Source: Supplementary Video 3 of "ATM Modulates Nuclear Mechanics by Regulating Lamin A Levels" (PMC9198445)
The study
The authors inhibit or remove ATM, a DNA damage response kinase, in human and mouse cells and examine lamins, nuclear deformability and migration through microfluidic channels.

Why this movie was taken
It is the inhibitor-treated example of the migration assay. MDA-MB-231 human breast cancer cells, given 10 µM of the ATM inhibitor KU-55933 from 24 h before the experiment and throughout it, are in a device with a 1 × 5 µm² constriction. Green is NLS-GFP, a fluorescent protein carrying a nuclear localization sequence; it marks nuclei and is also used as a nuclear rupture reporter. The grey background and the large dark discs are not labelled. Single panel; 14 frames, printed clock 0 to 130 min (about 10 min per frame if evenly spaced). Scale bar 5 µm.

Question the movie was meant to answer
How do the nucleus and cell behave at a narrow constriction under ATM inhibition, and over what time?

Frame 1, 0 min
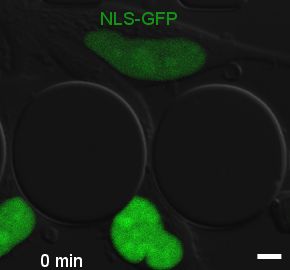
These breast cancer cells are migrating through a device whose gaps are much narrower than their nuclei; the dark discs are probably its pillars. Cytoplasm can thread through such a gap, but the nucleus, the largest and stiffest organelle, must be deformed by actomyosin and cytoskeletal forces, and its resistance comes mainly from the lamina (especially lamin A/C) and chromatin. In other confined cells, squeezing can rupture the envelope, and NLS-GFP then spills into the cytoplasm until the envelope is resealed and import restores it. The experiment probes whether a nucleus deprived of ATM activity for a day deforms and passes, and how quickly.

At the start, the lower central cell has its nucleus at the mouth of the gap. The nucleus tapers toward the opening and is cleft into two lobes behind, so it is probably already being pressed or pulled against the pillar, although the lobes could predate contact. Faint cytoplasm lines the gap and spreads beyond it, probably this cell's leading protrusion, though the other cell could contribute. NLS-GFP stays sharply nuclear, so envelopes look intact and import is working. The elongated nucleus beyond the pillars is dimmer, which could reflect lower expression or an earlier leak; one frame cannot tell.

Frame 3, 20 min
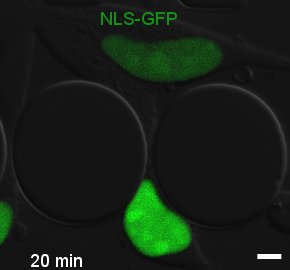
The cell is now driving its nucleus into the funnel between the two pillars, and the nucleus is yielding to their shape. Its front narrows to a blunt cone and advances about 3.5 µm, roughly 1 µm in the first 10 min and 2.5 µm in the next, while the rear follows and both flanks come to lie along the pillars. This is probably actomyosin pulling from the front, pushing from the rear, or both; the frames cannot separate them.

The rear cleft smooths out as the nucleus wedges in, so pillar pressure probably did not create the lobes, as I first suggested; a pre-existing fold that unfolded under load fits better. Such folds may provide slack envelope for reshaping.

NLS-GFP stays confined to the nucleus, so no rupture is detectable yet. Beyond the gap, granular cytoplasm now fills the exit more broadly, consistent with a growing leading protrusion, though the upper cell may contribute. The narrowest point still lies ahead.

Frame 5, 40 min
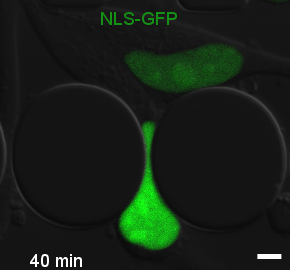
The nucleus has breached the narrowest point and is now being drawn into an hourglass. Its tip thins to a spike that reaches the neck by 30 min, then re-expands beyond it by 40 min to nearly 3 µm, about three times the width at the neck. The tip gains about 5 µm, then 7 µm, whereas the rear advances only about 2 µm overall, so the nucleus lengthens from roughly 16 to 26 µm. It is stretching through rather than sliding through as a rigid body, which indicates a highly deformable nucleus, although one treated cell cannot show that ATM inhibition is the cause.

Nucleoplasm is probably flowing forward as the lamina and chromatin yield. The leading part is dimmer, perhaps because it is thinner, or because it is a chromatin-poor bulge; no chromatin or lamin marker is present to decide. NLS-GFP does not visibly enter the cytoplasm, so there is no detectable rupture even at this strain. The bulky rear still has to pass.

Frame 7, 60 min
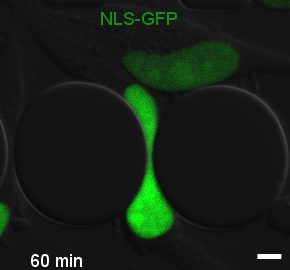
The nucleus is transferring its contents through the neck, with the front lobe filling as the rear lobe empties. The tip gains about 4 µm in each 10 min, slower than its 7 µm burst on breaching the neck, while the rear starts to follow, moving roughly 0.7 µm and then 1.5 µm. The nucleus therefore still lengthens, to about 32 µm. The rear lobe shrinks from about 12.5 to 10 µm across as the front lobe swells to about 5 µm, supporting the forward flow proposed earlier.

The front brightens as it widens, yet where the two lobes are equally wide it is still about a quarter dimmer than the rear. In-plane thinness therefore explains only part of its dimness. The front may also be shallower in depth, or hold less of whatever retains the reporter; chromatin content remains untested.

The front lobe bends around one pillar beneath the neighbour's nucleus. Granular cytoplasm already runs from the exit along that side, so the migrating cell is probably pulling that way, although the neighbour may also block the straight path. NLS-GFP still shows no visible cytoplasmic spill and the total nuclear signal does not fall, so the envelope appears to hold with the neck near 1 µm, although a small leak could escape detection.

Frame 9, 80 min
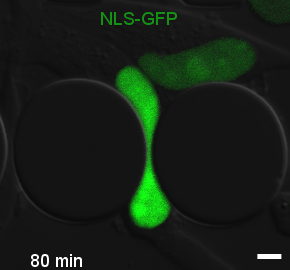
The nucleus stalls and then resumes, with its rear now following more closely. From 60 to 70 min it barely moves relative to the pillars. By 80 min the tip gains about 2.5 µm and the rear nearly 2 µm, so length rises only slightly, to about 33 µm. Contents keep crossing the neck: the rear lobe shrinks from about 10 to 8.5 µm across while the front lobe lengthens and widens.

The restart coincides with the neighbour's nucleus shifting roughly 4 to 5 µm sideways from the exit. This supports my suggestion that crowding held back or deflected the front lobe, although the advancing lobe may instead have nudged the neighbour, or renewed contractility may have restarted transit.

A brighter focus stays in the rear lobe, perhaps a nucleolus, which some NLS-GFP reporters enrich; the neighbour has similar foci. NLS-GFP still shows no visible spill, so the envelope appears to tolerate sustained confinement as well as rapid stretching.

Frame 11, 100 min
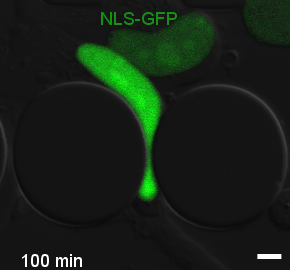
The nucleus has passed its tipping point and is now emptying quickly through the neck. From 80 to 90 min it creeps, gaining roughly 2 µm at the tip and 1.5 µm at the rear. By 100 min the tip has run about 9 µm along the pillar and the rear has moved about 5 µm, so the nucleus stretches to about 37 µm. The rear lobe falls from about 8 to 4 µm across, leaving most of the nucleus beyond the gap.

Resistance probably drops as less material remains to be squeezed. Tension in a small, curved rear lobe may also push contents into the larger front one, while contractility adds force.

The neighbour retracts in the same 10 min: it loses the long process it held over the other pillar, and its nucleus recoils about 8 µm in the direction the front lobe is travelling. Its retraction may have eased the lobe's path, or the two cells may simply move together; the frames cannot rank these. A rounded cell that touched the process at 90 min carries NLS-GFP faintly throughout its body, perhaps because it is in mitosis or its envelope has failed.

A bright focus in the front lobe coincides with a smooth, elongated body in the unlabelled image, so a nucleolus, probably stretched in transit, now lies beyond the neck. The migrating cell's cytoplasm still shows no visible spill.

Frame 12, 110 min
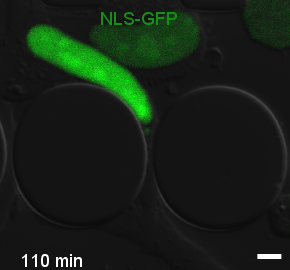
The nucleus has snapped free of the constriction and is starting to recoil. The rear, which moved about 5 µm in the previous interval, now travels roughly 16 µm and clears the neck, while the tip gains about 11 µm. The nucleus therefore shortens from about 38 to 31 µm. Stored elastic tension in the lamina and chromatin probably helps pull the tail through once the neck stops holding it, with actomyosin still advancing the whole nucleus. From the tip reaching the neck to the rear's exit, passage took roughly 70 to 80 min.

The nucleus remains a curved rod along the pillar, so shape recovery is incomplete, perhaps because of residual deformation or continued pulling.

A faint body about 1 µm across now trails the rear. It may be a pinched-off nuclear fragment, or a bleb still joined by an undetectably thin tether. Its retained NLS-GFP suggests it is membrane-enclosed. The cytoplasm shows no visible spill, though a brief rupture between frames could be missed.

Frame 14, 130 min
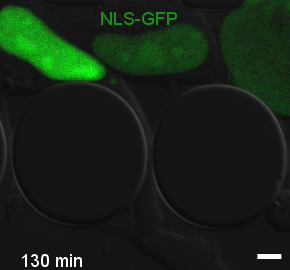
The freed nucleus is now relaxing as the cell carries it onward, and its shape is recovering over tens of minutes rather than springing back at once. The rear advances about 6 to 7 µm in each 10 min, while the tip gains only about 5 µm by 120 min. Length falls from about 31 to 28 µm, then to roughly 24 µm or slightly more, since the tip now leaves the view. The front broadens first, to about 9 µm, and the rear half fills out later, so lamina and chromatin probably relax viscoelastically. The rear remains narrow.

The small NLS-GFP body lags over 4 µm behind at 120 min, then closes to about 2 µm. It therefore travels with the cell, either as a pinched-off fragment in cytoplasm or on an unseen tether. The strand running back through the gap is the trailing cell body, not yet retracted.

This cell's NLS-GFP shows no visible spill through transit or recovery. By contrast, the rounded cell beyond the neighbour, whose NLS-GFP is spread faintly through its whole body, occupies much more of the view and comes to lie against the pillar by 130 min. It is perhaps dividing or has a failed envelope; either way, dispersed reporter at that level would be seen here. Attributing this ease of passage to ATM inhibition requires the control cells.

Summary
A migrating cell must force its nucleus, held in shape by lamina and chromatin, through gaps that its cytoplasm threads easily. Here the two-lobed nucleus starts at the funnel mouth (0 min), smooths its cleft and wedges in by 20 min. Its tip reaches the neck by 30 min and re-expands beyond it by 40 min. The nucleus then becomes an hourglass, with its front lobe filling as its rear lobe empties. It lengthens from about 16 to 33 µm by 80 min, despite near arrest between 60 and 70 min. Emptying accelerates between 90 and 100 min, as a neighbour at the exit retracts; length peaks near 37 µm, and the rear clears the neck by 110 min. The freed nucleus shortens to roughly 24 µm by 130 min but stays elongated, so recovery is slow and incomplete. Actomyosin probably supplies the force, though nothing here labels it. In this cell NLS-GFP stays nuclear throughout, apart from a small trailing body.

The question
The movie answers this partly. A nucleus in this treated cell stretches through a neck near 1 µm wide: entry at 30–40 min, hourglass transfer at 40–100 min, exit by 110 min and partial recovery by 130 min. Neck passage takes roughly 70–80 min. No NLS-GFP spill is visible from it and its total nuclear signal does not fall, although a brief or weak leak could be missed. Another cell in the field carries faint NLS-GFP throughout its body, so spread reporter at that level can be seen. In the DMSO movie (Video 2), one nucleus takes roughly 170 min, from about 80 to 250 min, spills NLS-GFP into the leading cytoplasm from 70–80 min and breaks into lobes. The treated cell is therefore faster and shows no rupture, which fits a softer nucleus. However, this is one cell each, the control nucleus starts with about twice the projected area, and there is no lamin marker, so ATM inhibition cannot be named as the cause.

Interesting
First, a body about 1 µm across, carrying NLS-GFP, trails the nucleus from 110 to 130 min. It may be a micronucleus-like fragment or a tethered bleb pinched off at the neck. I am confident it exists, but not of its nature. DNA, lamin and envelope markers with faster three-dimensional imaging would distinguish these, and show whether DNA was lost.

Second, transit is uneven, stalling at 60–70 min and accelerating after 90 min. Falling resistance, pulsed contractility or the neighbour's retraction could each explain it. In fibrosarcoma cells, recoil of a deformed nucleus on leaving a tight pore gives similar speed peaks, and softer nuclei give smaller ones (PMC6627020). The timing is clear; the cause is a guess. Myosin and traction imaging, myosin inhibition and isolated cells would test it.

Third, the initial cleft disappears as the nucleus wedges in. Folded envelope may provide slack that protects against rupture. I am moderately sure of the unfolding, but unsure of protection. Three-dimensional envelope imaging could compare transit and rupture in folded and smooth nuclei of matched size, with and without inhibitor.

